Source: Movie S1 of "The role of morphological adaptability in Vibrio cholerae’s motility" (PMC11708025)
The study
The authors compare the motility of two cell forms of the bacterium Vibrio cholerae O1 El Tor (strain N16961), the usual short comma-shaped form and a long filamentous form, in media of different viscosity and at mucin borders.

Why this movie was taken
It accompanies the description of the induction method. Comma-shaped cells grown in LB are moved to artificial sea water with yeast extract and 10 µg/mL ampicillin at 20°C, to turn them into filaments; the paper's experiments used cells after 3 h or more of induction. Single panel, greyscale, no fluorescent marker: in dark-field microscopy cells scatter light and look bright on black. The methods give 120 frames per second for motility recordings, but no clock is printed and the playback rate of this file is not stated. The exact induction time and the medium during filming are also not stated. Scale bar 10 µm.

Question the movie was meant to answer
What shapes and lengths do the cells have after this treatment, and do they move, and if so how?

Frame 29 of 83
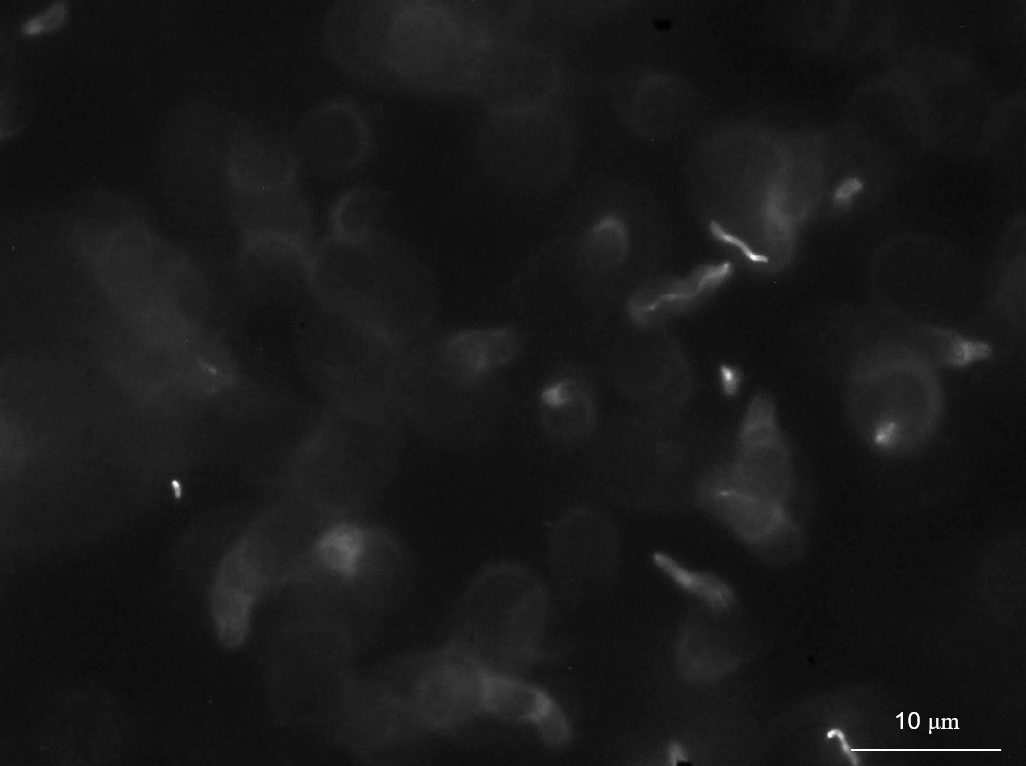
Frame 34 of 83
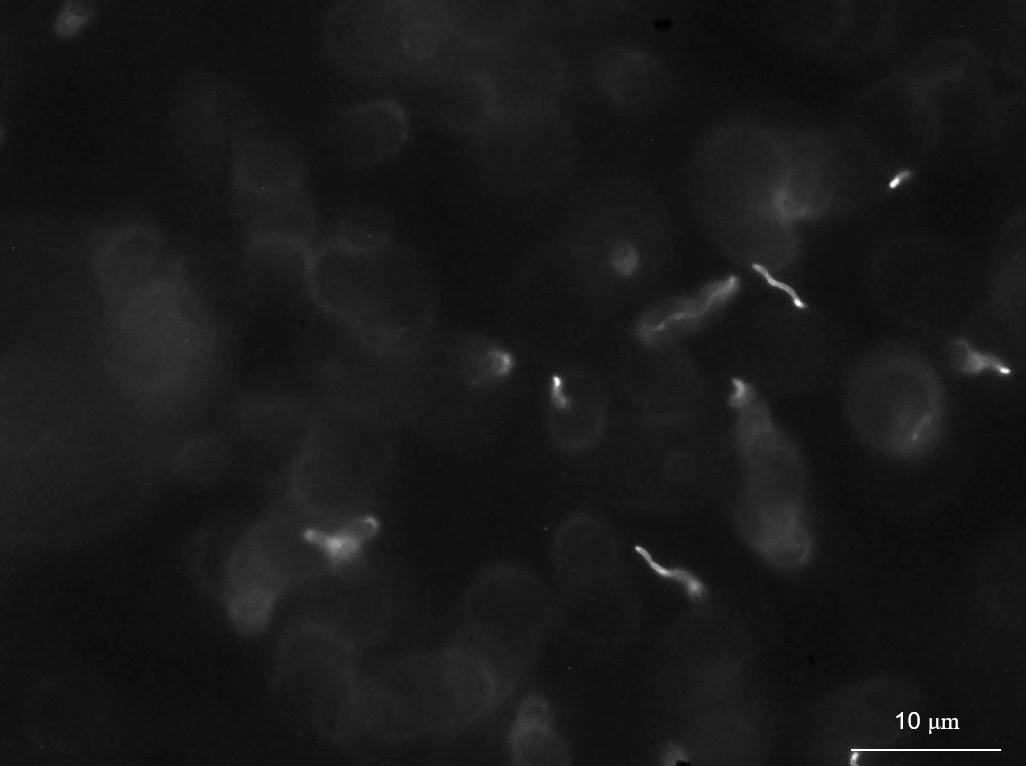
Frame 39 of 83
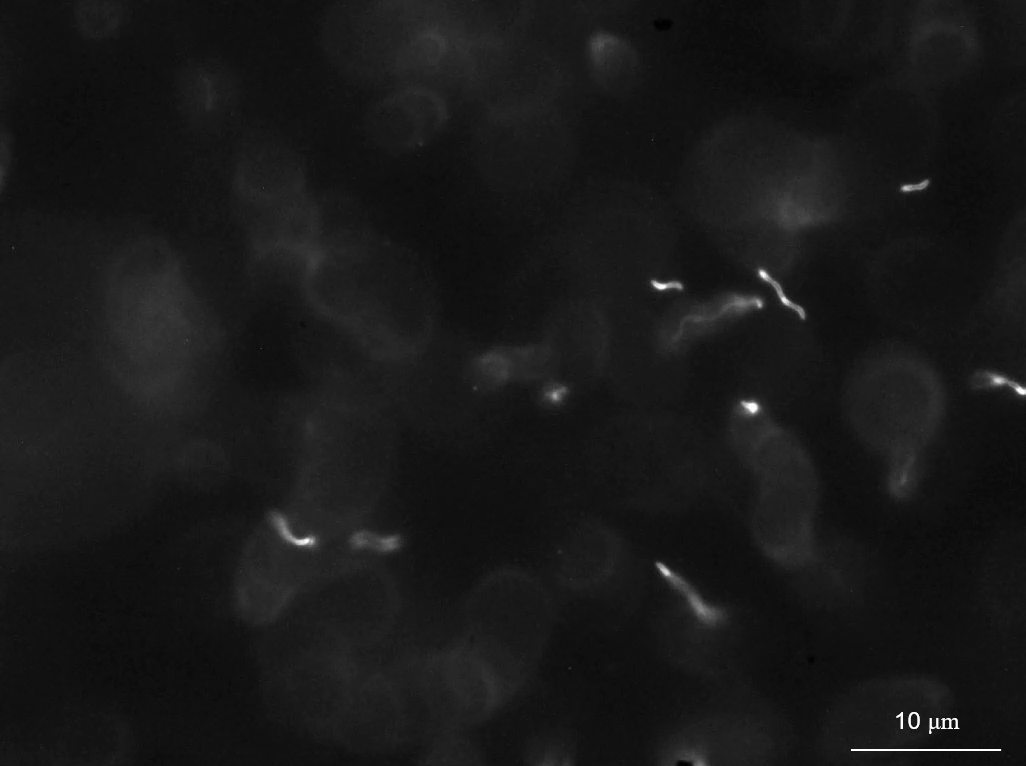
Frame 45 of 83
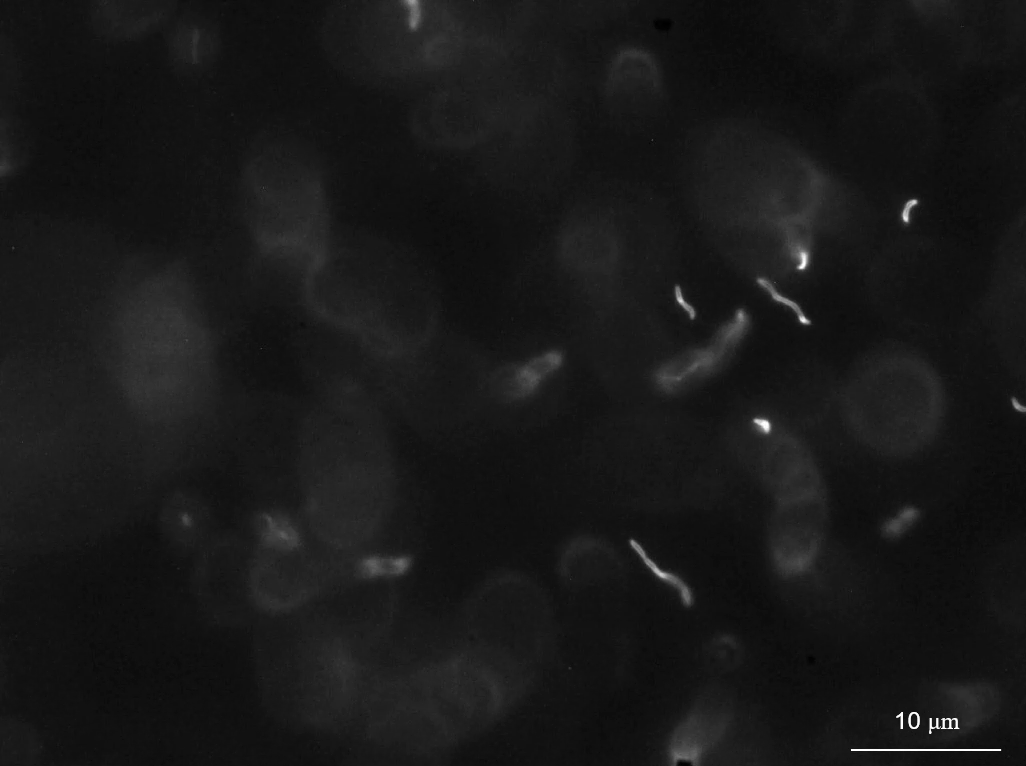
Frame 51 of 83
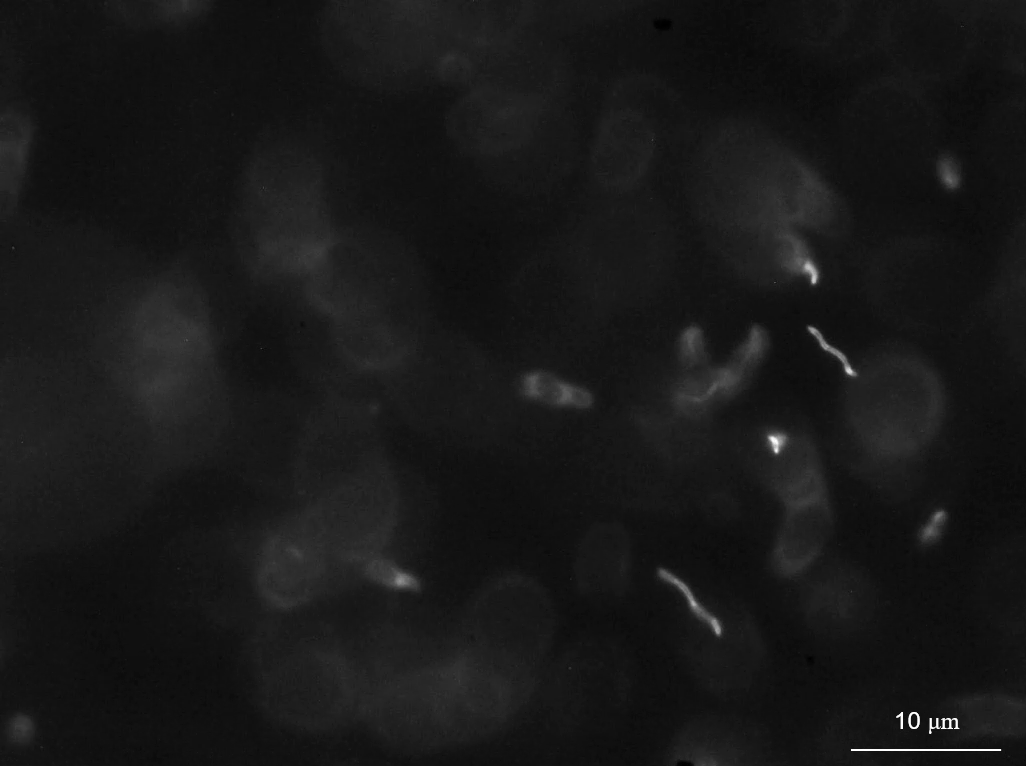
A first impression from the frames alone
Filaments shuttle back and forth on one axis with no flick. Seen: the 6 µm filament changes direction at about frames 33, 38, 47, 53 and 77, and the S-shaped one at about 36 and 43, while their axes turn little. Known from other work: V. cholerae usually flicks by about 90 degrees when going from backward to forward swimming (PMC8478464). Inference: a long body may resist the flick by drag, the hook may not buckle at this load, or a flagellum at each pole takes turns. The short top comma also resumes without a visible flick (68-79), so length alone may not explain it.

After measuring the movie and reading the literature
Long cholera cells back up without flicking
Three elongated cholera bacteria in two movies reversed along nearly the same line, with no sharp sideways flick at any of 12 clear reversals, and the source paper already reports and plots this loss of flicking against cell length.

Two elongated Vibrio cholerae cells in this movie reverse without a sideways flick, as the first reader saw. The comparison that would make this a length effect, short cells flicking in the same conditions, could not be made: I found no certain short-cell flick here, and the comma cells in Movie S3 are too crowded to follow. What can be counted is 0 flicks in 12 clear reversals by 3 filaments.

The 5.8 µm filament swims to and fro in strokes of 2.4 to 9.7 µm. At its four clear reversals (frames 38, 47, 53 and 77) the heading turns by 170-177 degrees while the body axis moves by about 3 degrees or less; an earlier turn at frame 33 is too blurred to score. The 4.5 µm S-shaped filament reverses twice, at frames 36 and 43, with its axis unchanged, then swims 25 µm along a path that bends by about 20 degrees. 'Shuttling on one axis' therefore fits the first cell and only loosely the second. In Movie S4 an 11 µm filament does the same at 6 of 6 reversals, its axis changing by at most 10 degrees. Movie S2 contains no reversal.

Some results cut the other way. A 2.6 µm cell also backs up and resumes without a flick. Three other elongated cells could not be scored, and two of them change axis, one gradually by about 75 degrees. These cells limit any wider claim.

The source paper already makes the point. Its text says filaments lost the flick and instead make wide turns or back-and-forth movements. Figure 2 contrasts a flicking comma track with a filament track that only reverses, and plots flick probability against cell length for hundreds of cells. By eye, that plot gives about 45% near 6 µm and just over 50% near 4.5 µm. Flicks belong to backward-to-forward switches, so only three or four reversals of the two cells are real tests, and seeing none has a chance of 8-14% under the paper's curve (assuming independence). They are ordinary examples of its trend.

The proposed causes, drag on a long body, a hook that does not buckle, or flagella at both ends, remain untested. The paper notes only that filaments may carry a shorter terminal flagellum. The finding is real, repeats in one other movie, and is in its own source.

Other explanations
1. Chance in cells that still flick part of the time: 8-14% for the two cells here; the short cell reversing without a flick fits. It is a weak account of 6 of 6 at 11 µm in S4. Likely a contributor here.
2. Flagella at both poles taking turns: not testable without a label. Fig 1B shows thin filaments emerging from the side of the body near one end of a filamentous cell; the Discussion mentions a shorter flagellum at the terminal segment. About 10%.
3. Out-of-plane flick hidden by projection: projected length stays 5.3-6.0 µm in the first cell (about 5.3-5.5 µm around frame 38, 5.7-6.0 µm at the later reversals) and 4.4-4.6 µm in the second, which argues against a large tilt; no 3D data exist. Under 5% for all clear reversals.
4. Drift, flow or repeated frames: rejected for these strokes, 21-146 px against a 1.3 px shift, with duplicates only at the file's ends.
5. Flick missed between frames: a flick leaves a lasting new heading, which was not seen. Unlikely.

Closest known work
PMC11708025 (source, opened): same strain, treatment and phenomenon, with flick probability plotted against length including 4-6 µm. Nothing is left as new beyond frame-by-frame axis angles for three cells.
PMC8478464 (opened at passages): V. cholerae O395-NT in 3D does run-reverse-flick, about 90 degrees at backward-to-forward switches, attributed to hook buckling; the passages returned concern normal cells.
PMC3707849 (not opened, abstract opening only): V. coralliilyticus uses run-reverse and three-step flick patterns depending on oxygen; no length effect in the part seen.

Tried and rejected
Automatic tracking of all cells to compare flick rates by length: outlines fragment as cells defocus, and the detector missed the short cell's reversal, so it was not used as a population measure. Three further elongated tracks (4, 9, 15) inspected by eye: too blurred or wobbling to score. Short-cell flick as positive control: the best candidate (frames 13-16) is a deep, tilting cell. Movie S3 as comma control: too crowded. Speeds in µm/s: the file's frame interval is not stated. Five literature searches surfaced no separate paper on flicking in filamentous Vibrio.

